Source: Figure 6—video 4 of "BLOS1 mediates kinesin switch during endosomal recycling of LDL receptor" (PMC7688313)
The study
The authors examine how LDL receptor is carried in recycling endosomes along microtubules in liver cells, and which kinesin motors take part. KIF13A is a kinesin-3 motor; KIF3B is a subunit of the kinesin-2 motor KIF3.

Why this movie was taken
To look at KIF13A-positive tubules when kinesin-2 is disturbed. Live Hep G2 cells (human liver line) express KIF13A-GFP and KIF3B-R-Scarlet. KIF3B-R is a rigor mutant, used as a dominant negative, that binds microtubules but cannot move along them. Colours are uncertain: the printed label gives KIF3B-R-Scarlet as green and KIF13A-N2 as red, but the fluorophores suggest the reverse (green KIF13A-GFP, red KIF3B-R-Scarlet), so the label may be swapped. Left: whole field. Right: magnified views of a boxed region, merged (top) and green alone (bottom). Confocal, one image every 0.5 s; the clock appears to be minutes:seconds, from 00:00 to 01:15. The file may play the series more than once. Arrows are added by the authors. Scale bar 10 µm.

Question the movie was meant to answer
How do KIF13A-positive tubules behave over time in a cell expressing KIF3B-R?

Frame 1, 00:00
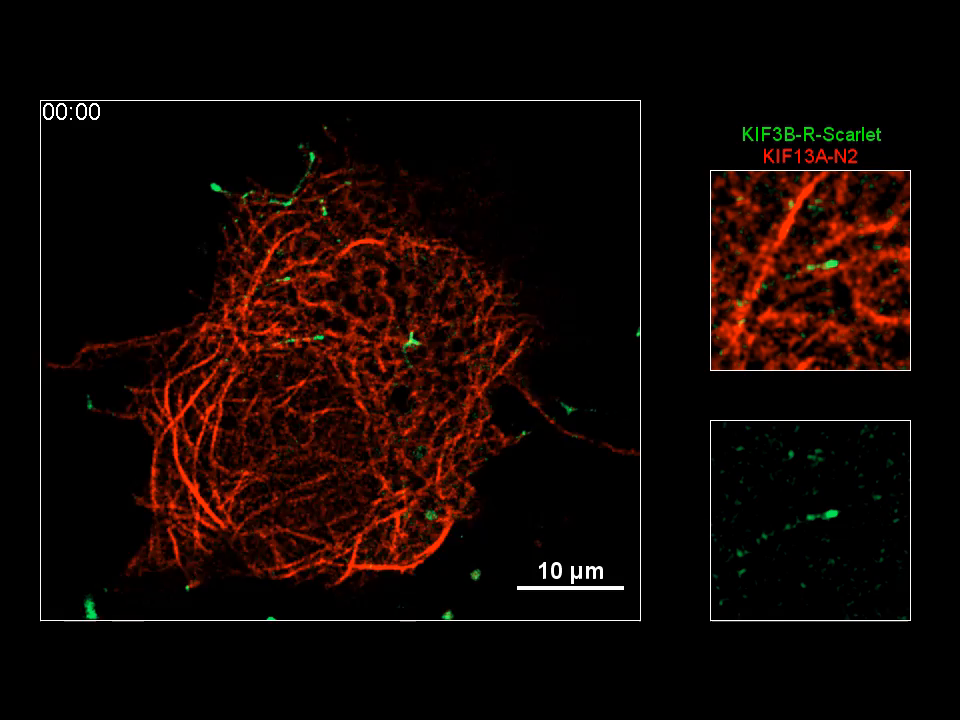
A liver cell returns internalised receptors such as LDL receptor to its surface through recycling endosomes, which motors can draw into thin tubules along microtubules. KIF13A and KIF3 both walk toward microtubule plus ends, which in many cells lie mostly outward. Here rigor KIF3B-R should grip the tracks without stepping, which may block endogenous KIF3, obstruct other motors or bundle the microtubules. The experiment asks whether KIF13A-positive tubules still form and move under those conditions.

The cell is already heavily loaded with the rigor motor: one signal coats a dense filament network, with thick curved bundles near the cell margin and strands entering thin processes. That is how a microtubule-locked motor should look, so I read this signal as KIF3B-R and the sparse one as KIF13A, taking the printed label to be swapped.

KIF13A sits in scattered puncta, a few short or branched tubules inside the cell, and bright spots in the peripheral protrusions, as expected if it reaches outward-facing plus ends. In the magnified region, one short KIF13A element has a bright end and a fainter, broken tail lying along the filaments, probably a tubule on a track. So KIF13A-positive tubules exist despite KIF3B-R, but a single frame cannot show whether they move, and without a control cell the bundling cannot be pinned on the mutant.

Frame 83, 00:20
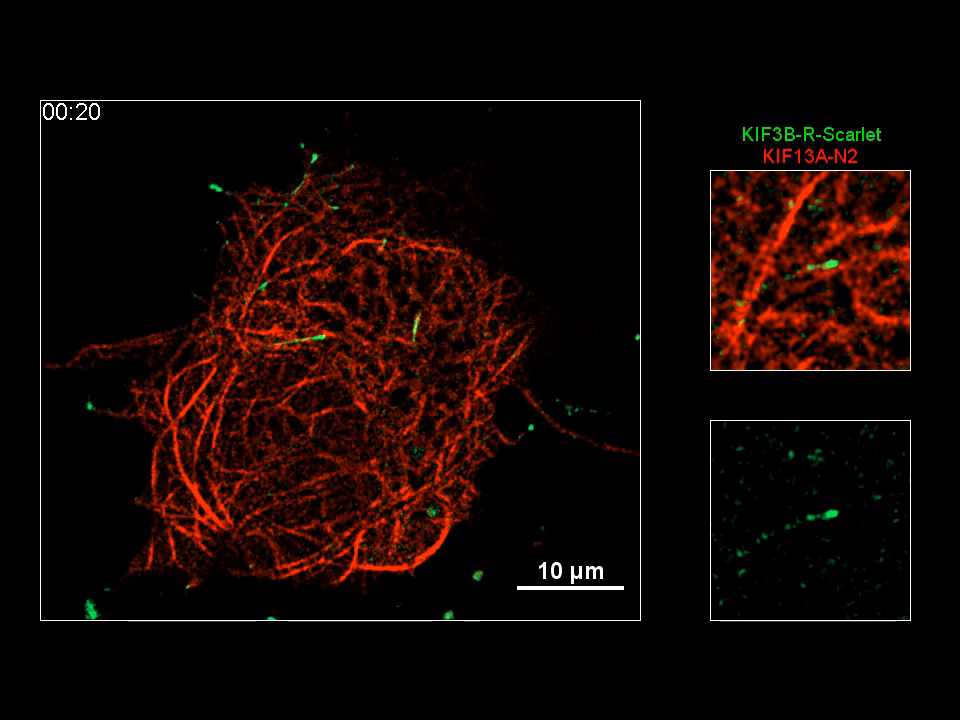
KIF13A-positive tubules are still being remodelled, though the longest internal one stays largely in place. The small branched element sends up an arm that roughly doubles to 2–3 µm, mostly within the first several seconds. It then holds an L shape until its short foot disappears between 00:17 and 00:20, leaving a straight tubule. Motors probably drew the arm along a track; the foot may have retracted, been cut off or left focus.

A second internal tubule becomes a more continuous streak of about 5 µm while its bright tip barely advances. KIF13A may be held there by rigor KIF3B-R obstructing the track, but a microtubule end could also stop it. Near the edge, a long curved tubule breaks into pieces, by fission or by leaving focus. The rigor-decorated bundles hardly move, so they can serve as a reference.

The magnified panels stay frozen, so they are no evidence of stalling. The tubule they show can be followed in the whole-cell view: its tip folds back within about 5 s, swings onto the neighbouring thick bundle by about 00:15, and is gathered into a compact element beside that bundle by 00:20. It is therefore being pulled about and reshaped close to its original site, not stalled and not carried away.

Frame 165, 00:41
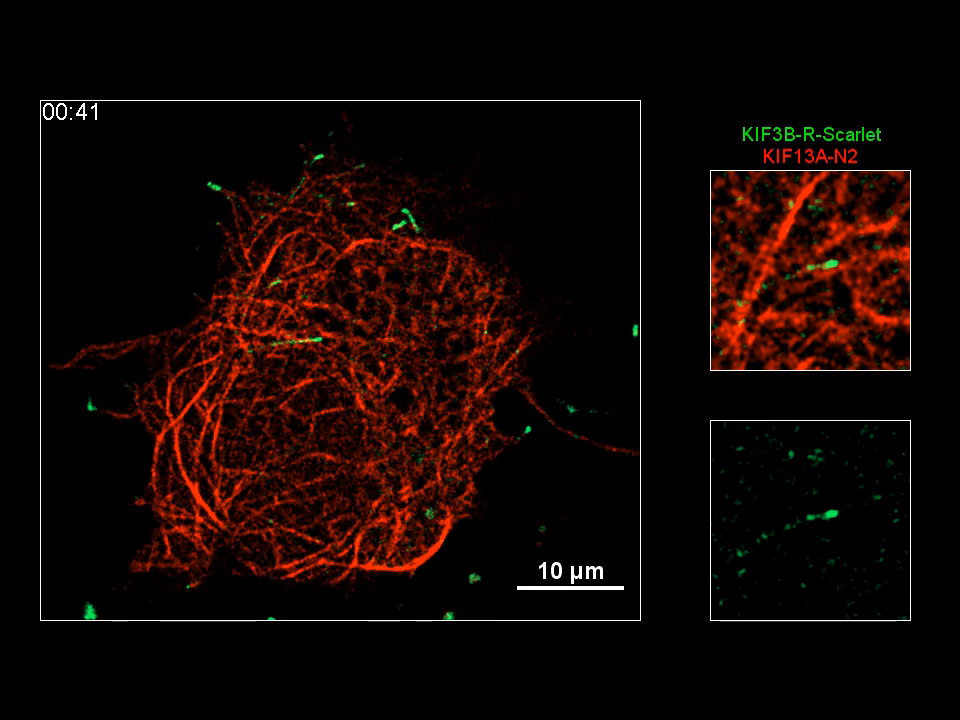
KIF13A-positive membrane can still make a long outward run in this cell, so rigor-decorated tracks are not blocked everywhere. The straightened internal tubule stretches to about 5 µm by 00:27, its leading end extending toward the margin while its rear stays put. At about 00:29–00:30 the rear lets go, and the whole tubule, now faint and beaded, slides outward along the same line until its front brightens near the edge by 00:36. It stays visible in every image between, so this is very probably one carrier. Its front covers about 6 µm in 9–10 s, at up to roughly 1 µm/s, then slows at the periphery. That is below the 1.55 µm/s measured for single KIF13A motors in vitro (PMC9364601) but well within kinesin range. Release of a rear anchor probably set it free; the fading suggests it passed slightly out of focus on the way.

A second short element, already close to the edge, lengthens and shifts to meet it, leaving two bright pieces side by side at 00:41, perhaps where tracks end.

The other 5 µm internal tubule still holds its bright tip nearly fixed. That contrast within one cell suggests local obstruction or anchoring rather than global failure of KIF13A, though without a control, KIF3B-R cannot be blamed for the stall.

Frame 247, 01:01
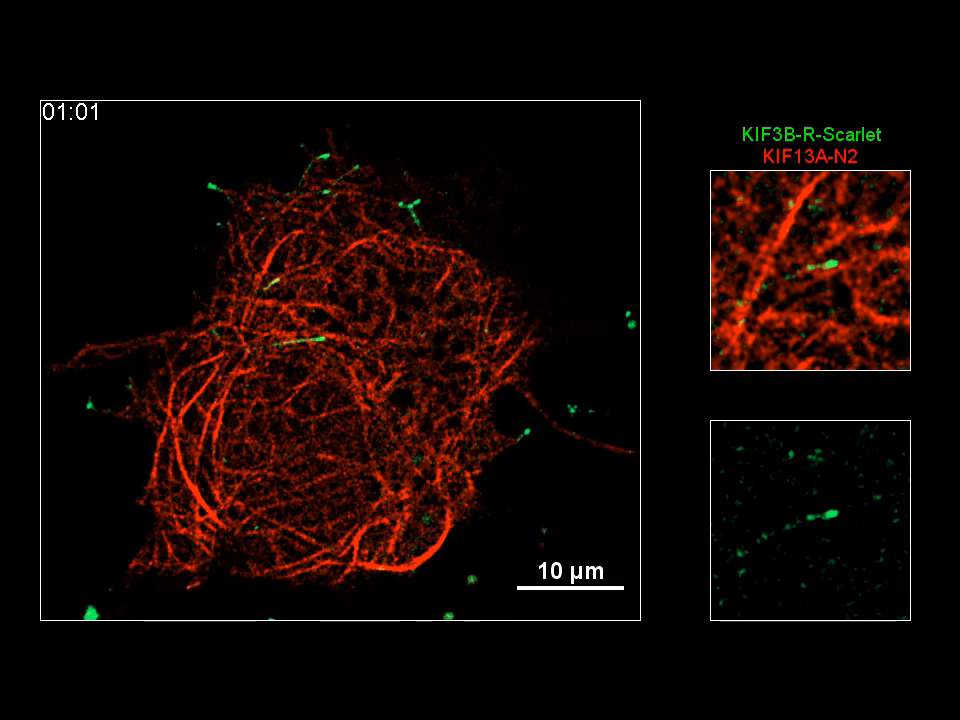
KIF13A-positive membrane now mostly remodels in place, with no new long run like the earlier one. At the periphery, the two adjacent elements draw together into a compact cluster by 00:44, then open into a three-armed Y by 00:48 that persists, with changing arms, to 01:01. The tubules may have fused, with motors pulling the arms along diverging tracks, but two crossing tubules would look the same at this resolution. The Y stays near the margin, so membrane retained there is still being pulled or reshaped.

The 5 µm internal tubule keeps its bright tip almost fixed for another 20 s while its tail varies in brightness, which favours a lasting hold over a brief pause. The shorter tubule that the magnified panels show behaves differently: its tip pushes out by more than 1 µm until about 00:49, falls back, and by 01:01 the tubule has tilted to a steeper angle. It is thus being pulled and released, not held rigidly. Its overlap with KIF3B-R suggests it lies along a decorated filament, but does not show that the rigor motor is what restrains it.

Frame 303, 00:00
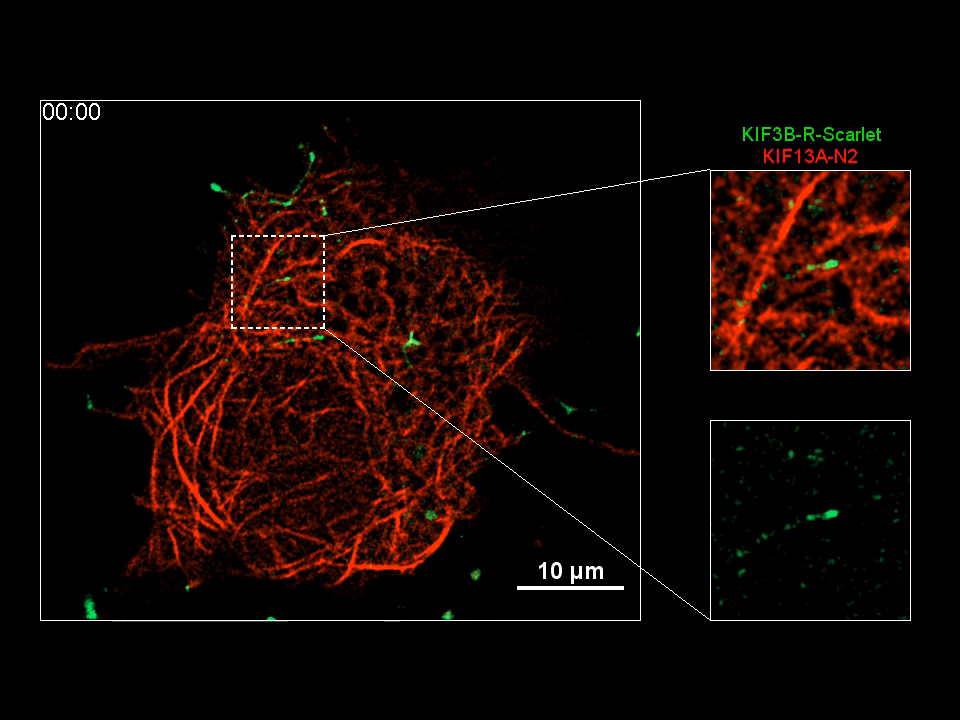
KIF13A-positive membrane ends the recording in two states: some is retained near the cell edge and some is held deeper inside. Through 01:13, the peripheral Y keeps its three arms and moves little. The long internal tubule's tail fades and extends again to about 5–7 µm, while its tip stays put. The shorter tubule nearby contracts, bends and lengthens at one site, perhaps pulled by motors while partly anchored.

The clock then returns to 00:00 because the series restarts, so nothing has reverted. Comparing start and end, the long tubule's tip shows almost no net movement over 73 s. The branched element's original site is empty, and the peripheral Y lies about 12 µm farther out, which its outward run accounts for.

The box confirms that the magnified tubule is the shorter one. It stays within the boxed area throughout and ends only 1–1.5 µm from where its tip began, so it was remodelled rather than transported. Without a control, KIF3B-R cannot be assigned the hold.

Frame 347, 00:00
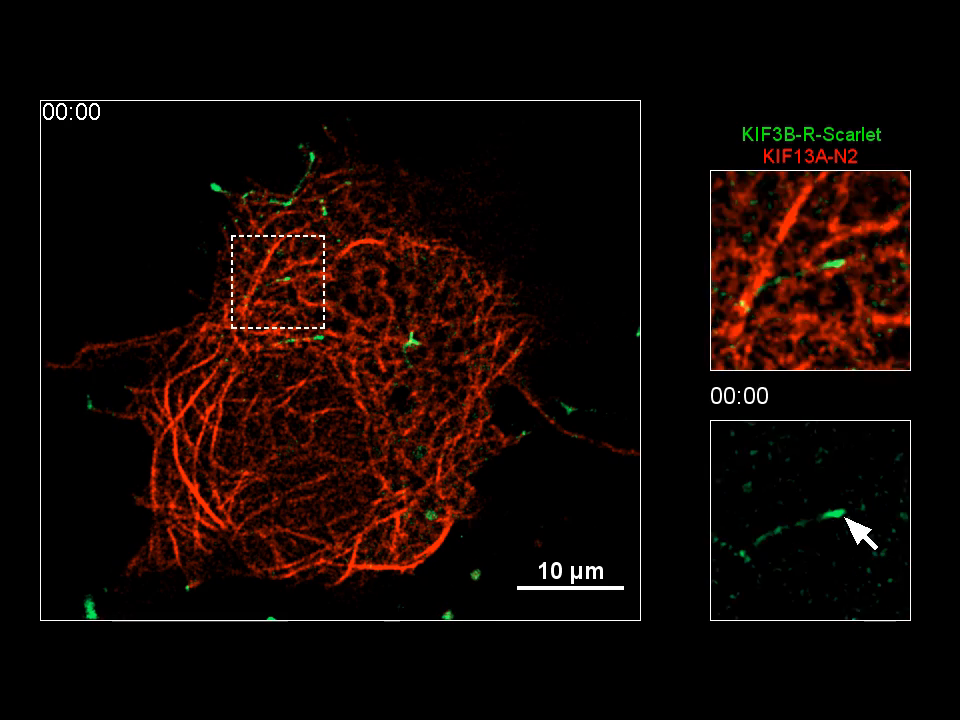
The boxed KIF13A-positive tubule probably has a longer, thinner body than the opening image suggested. Its bright end lies ahead of a faint, curved tail that now runs almost continuously for about 4 µm, back toward a thick KIF3B-R-decorated bundle, where earlier there were separate spots on roughly the same path. Those spots were therefore likely parts of one tubule, thinly filled or slightly out of focus, rather than separate vesicles.

The whole-cell view is now held at its start while the magnified series begins on its own clock, with the authors' arrow on the bright end. It replays the same seconds at higher magnification, so it gives a closer look at the tubule already seen to fold back and push out again. The bright end sits about 0.3 µm farther from the bundle than in the first image, 0.5 s earlier. The step fits kinesin-driven pulling, but it is too small to count as transport: the nearby filaments also look slightly different.

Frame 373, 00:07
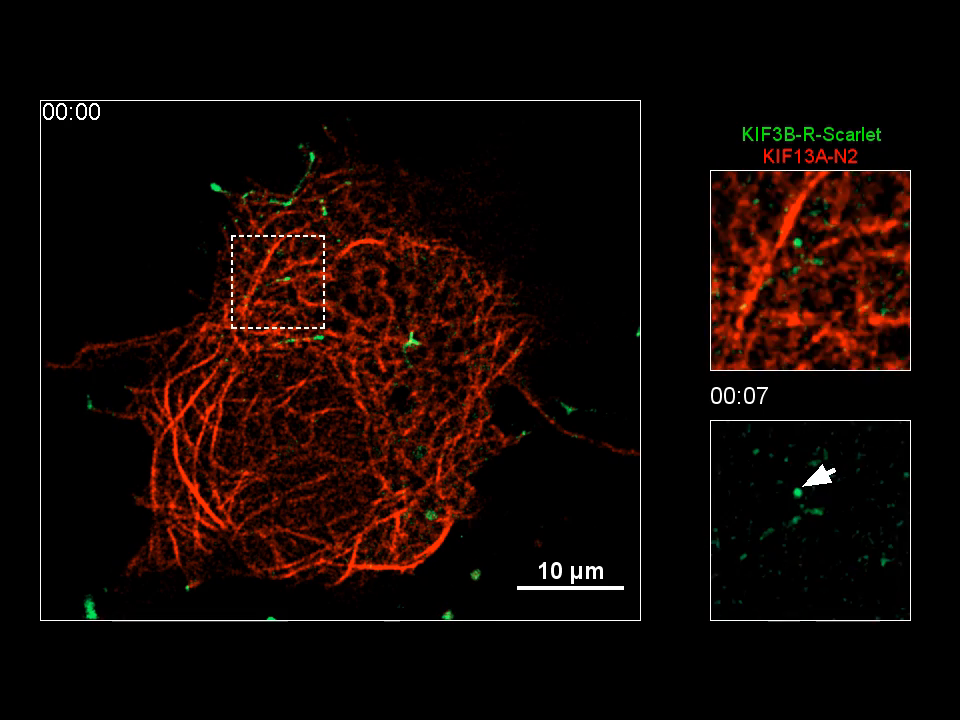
The boxed KIF13A-positive tubule stops extending within about 2 s, and its leading end falls back and then re-points by growing a new arm. The bright end retreats about 1 µm toward the thick KIF3B-R-decorated bundle by 00:05, while the bright region first lengthens and then splits into two spots. By 00:06 a second arm stands at a steep angle to the first, joined to it in a V, and the authors mark both ends. At 00:07 the new arm's end is a compact round spot about 1 µm from the dimming old tip, with no resolved link in that image, though half a second earlier a thin neck still joined them.

Loss of grip by motors could let membrane tension pull the end back, and motors engaging a crossing microtubule could then draw out the new arm while the old tip withdraws. Fission of the spot is possible, but a neck too thin or out of focus would look the same. Whether KIF3B-R caused the retreat remains untested.

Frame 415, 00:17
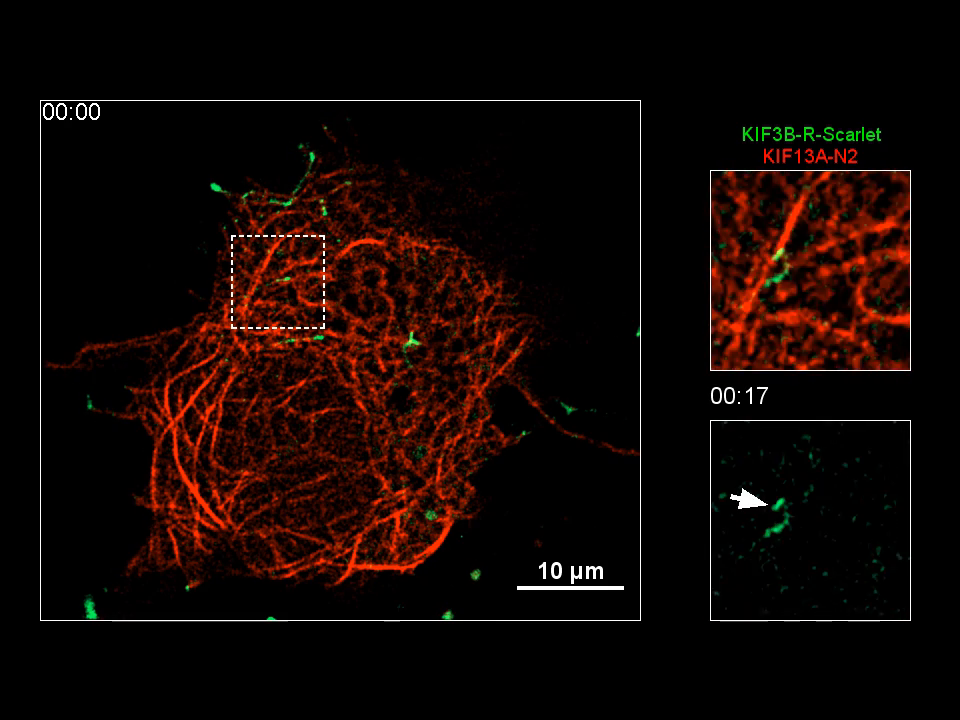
The boxed KIF13A-positive tubule stays connected and swings its leading end onto the thick KIF3B-R-decorated bundle instead of returning to its earlier line. By 00:08–00:09 the round spot is the tip of a continuous curved tubule about 4 µm long, whose tail runs back to the bundle, and the old tip has gone. The tubule has thus exchanged one leading end for another, which favours an unresolved neck over fission at 00:07.

The tip then drifts sideways by roughly 0.6 µm, reaching the bundle by about 00:15. It stays there and slides a little back along it, and at 00:17 it lies elongated on the bundle, while the bent body looks shorter and brighter and the far tail has faded. This averages about 0.1 µm/s, far below the 1.55 µm/s of single KIF13A motors in vitro (PMC9364601), so capture by a neighbouring track, with membrane tension pulling the curve in, fits better than a processive run. Motors on the tip may now be gripping the bundle, but overlap in one optical plane cannot prove attachment or show that KIF3B-R slows it.

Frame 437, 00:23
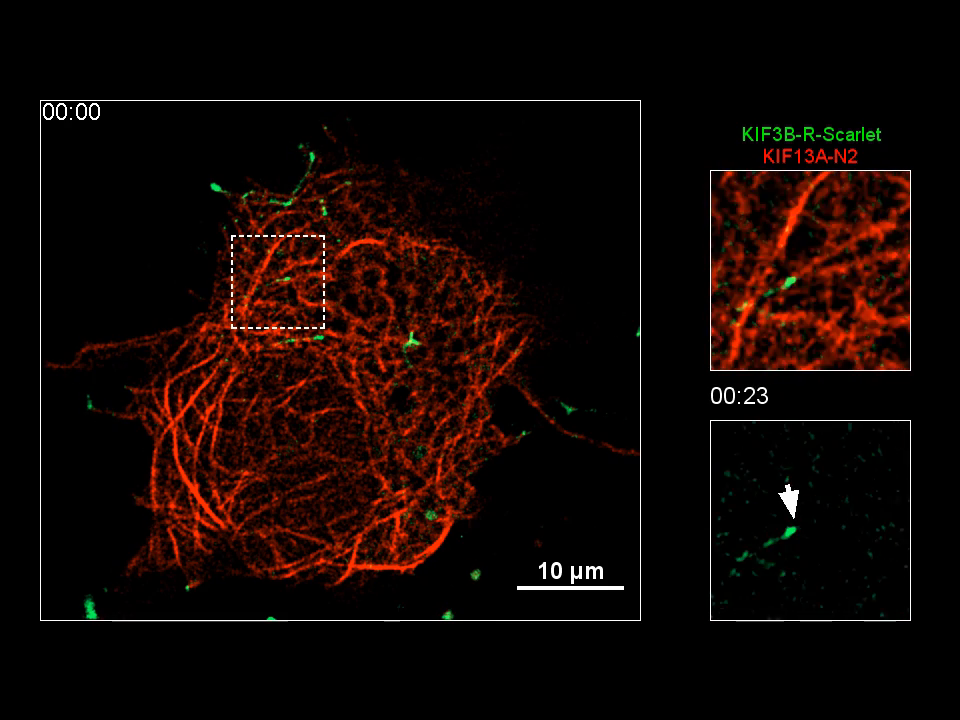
The boxed KIF13A-positive tubule loses its hold on the thick KIF3B-R-decorated bundle, folds up, and straightens to point away from it again. Through 00:19 its tip stays at the bundle while the body tightens into a hairpin. By 00:20 the tip looks partly separated from the body, and by 00:21 both are gathered into a compact bright element beside the bundle. The leading end then turns away from the bundle, and at 00:23 the tubule is nearly straight, about 2.5 µm long, with a thin tail running back across the bundle.

The capture I suggested at 00:17 was therefore brief at most. Motors on the tip probably let go, membrane tension drew the hook in, and motors then re-engaged another track, although elastic unbending could also straighten it. The new advance is only about 0.5 µm in 2 s, and the tip is still well short of its starting position. KIF13A membrane thus remains mobile and keeps changing direction here, without sustained transport; whether KIF3B-R causes this is untested.

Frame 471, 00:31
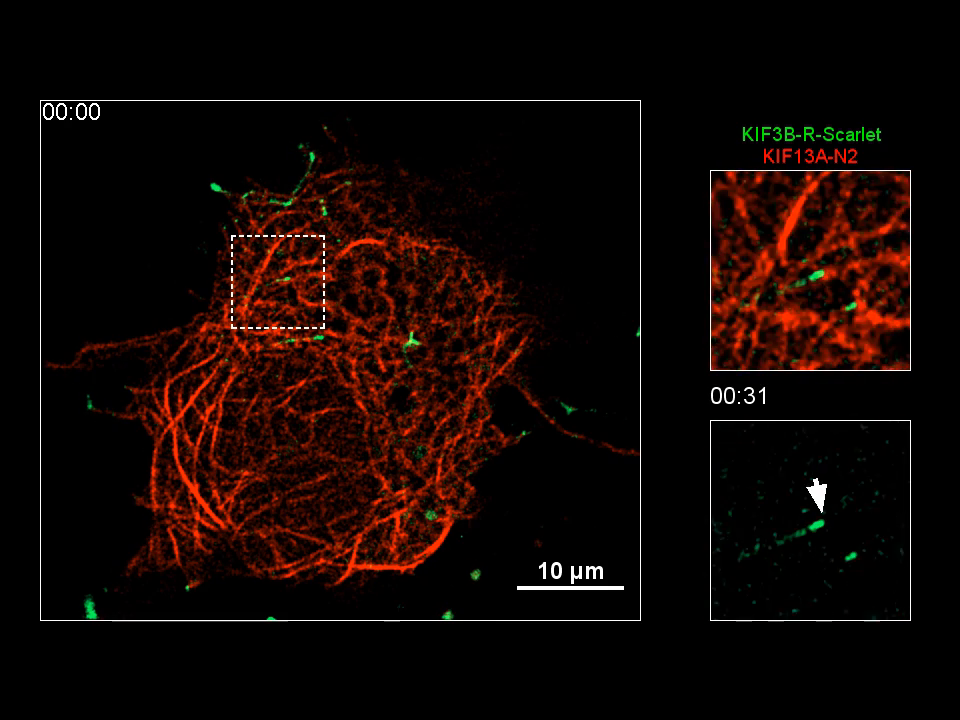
The boxed KIF13A-positive tubule now extends steadily away from the thick KIF3B-R-decorated bundle along one line, as expected if motors at its leading end have kept their grip. From 00:23 to 00:31 the tip advances about 1.3 µm in small steps, while the faint tail still reaches back to the bundle. The tubule therefore stretches from roughly 3 to 4 µm rather than moving off as a whole. It lines up with a decorated filament, probably its track. The tip remains slightly short of its starting position, so this advance mostly recovers lost ground. It is not outward transport, because the line does not lead toward the nearest cell margin.

A second KIF13A-positive element enters from the cell-interior side by 00:29 and moves about 1.6 µm toward the tubule in 2 s. If it is one carrier, about 0.8 µm/s fits motor-driven transport, against 0.15 µm/s for the tubule. Rigor motors evidently do not block all movement here; an anchored tail or membrane tension could slow the tubule, as could local KIF3B-R obstruction.

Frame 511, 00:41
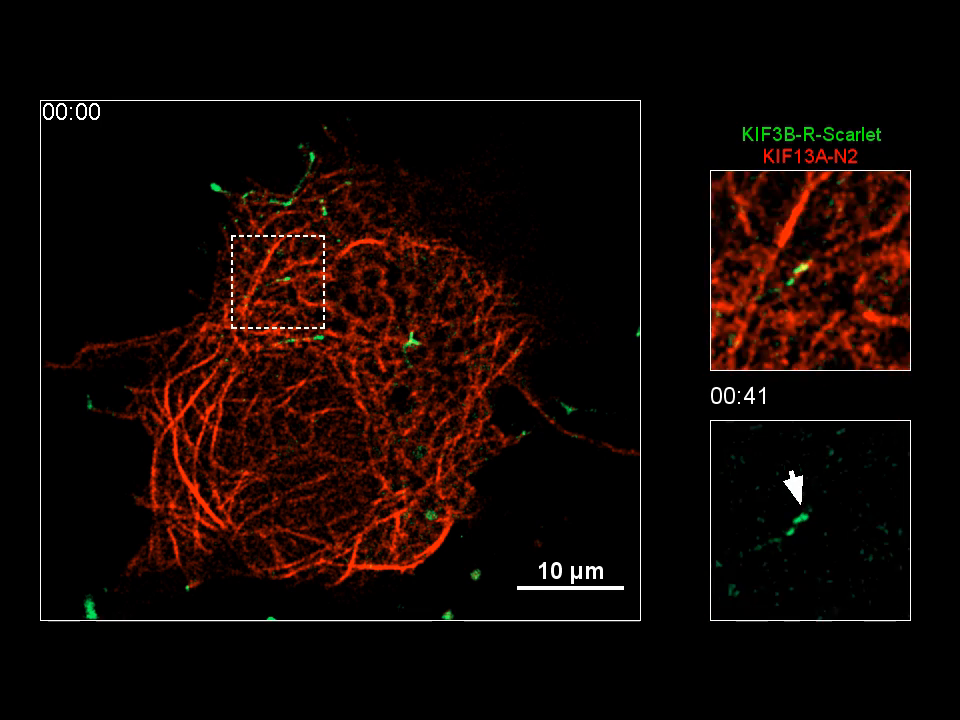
The boxed KIF13A-positive tubule reaches the limit of its extension and then springs back, so the grip I inferred at 00:31 did not last. Its tip creeps forward about 0.7 µm by 00:38, roughly regaining its starting position, while the faint tail still points back to the KIF3B-R-decorated bundle. It slips slightly by 00:40 and by 00:41 has lost about 1.3 µm in total, its bright end now steeper and beaded. This loss, over about 2 s, is several times faster than the gain. Slow gain followed by fast loss fits motors pulling against membrane tension until they detach; dynein pulling or a shifting microtubule could look similar.

The second element does not reach the tubule. It turns around at about 00:31–00:32 and travels back about 3 µm in 4 s toward the cell-interior side it came from, leaving the box or focus by 00:36. Such a turn could come from a switch between kinesin and dynein or onto another microtubule, so its speed cannot be credited to one motor.

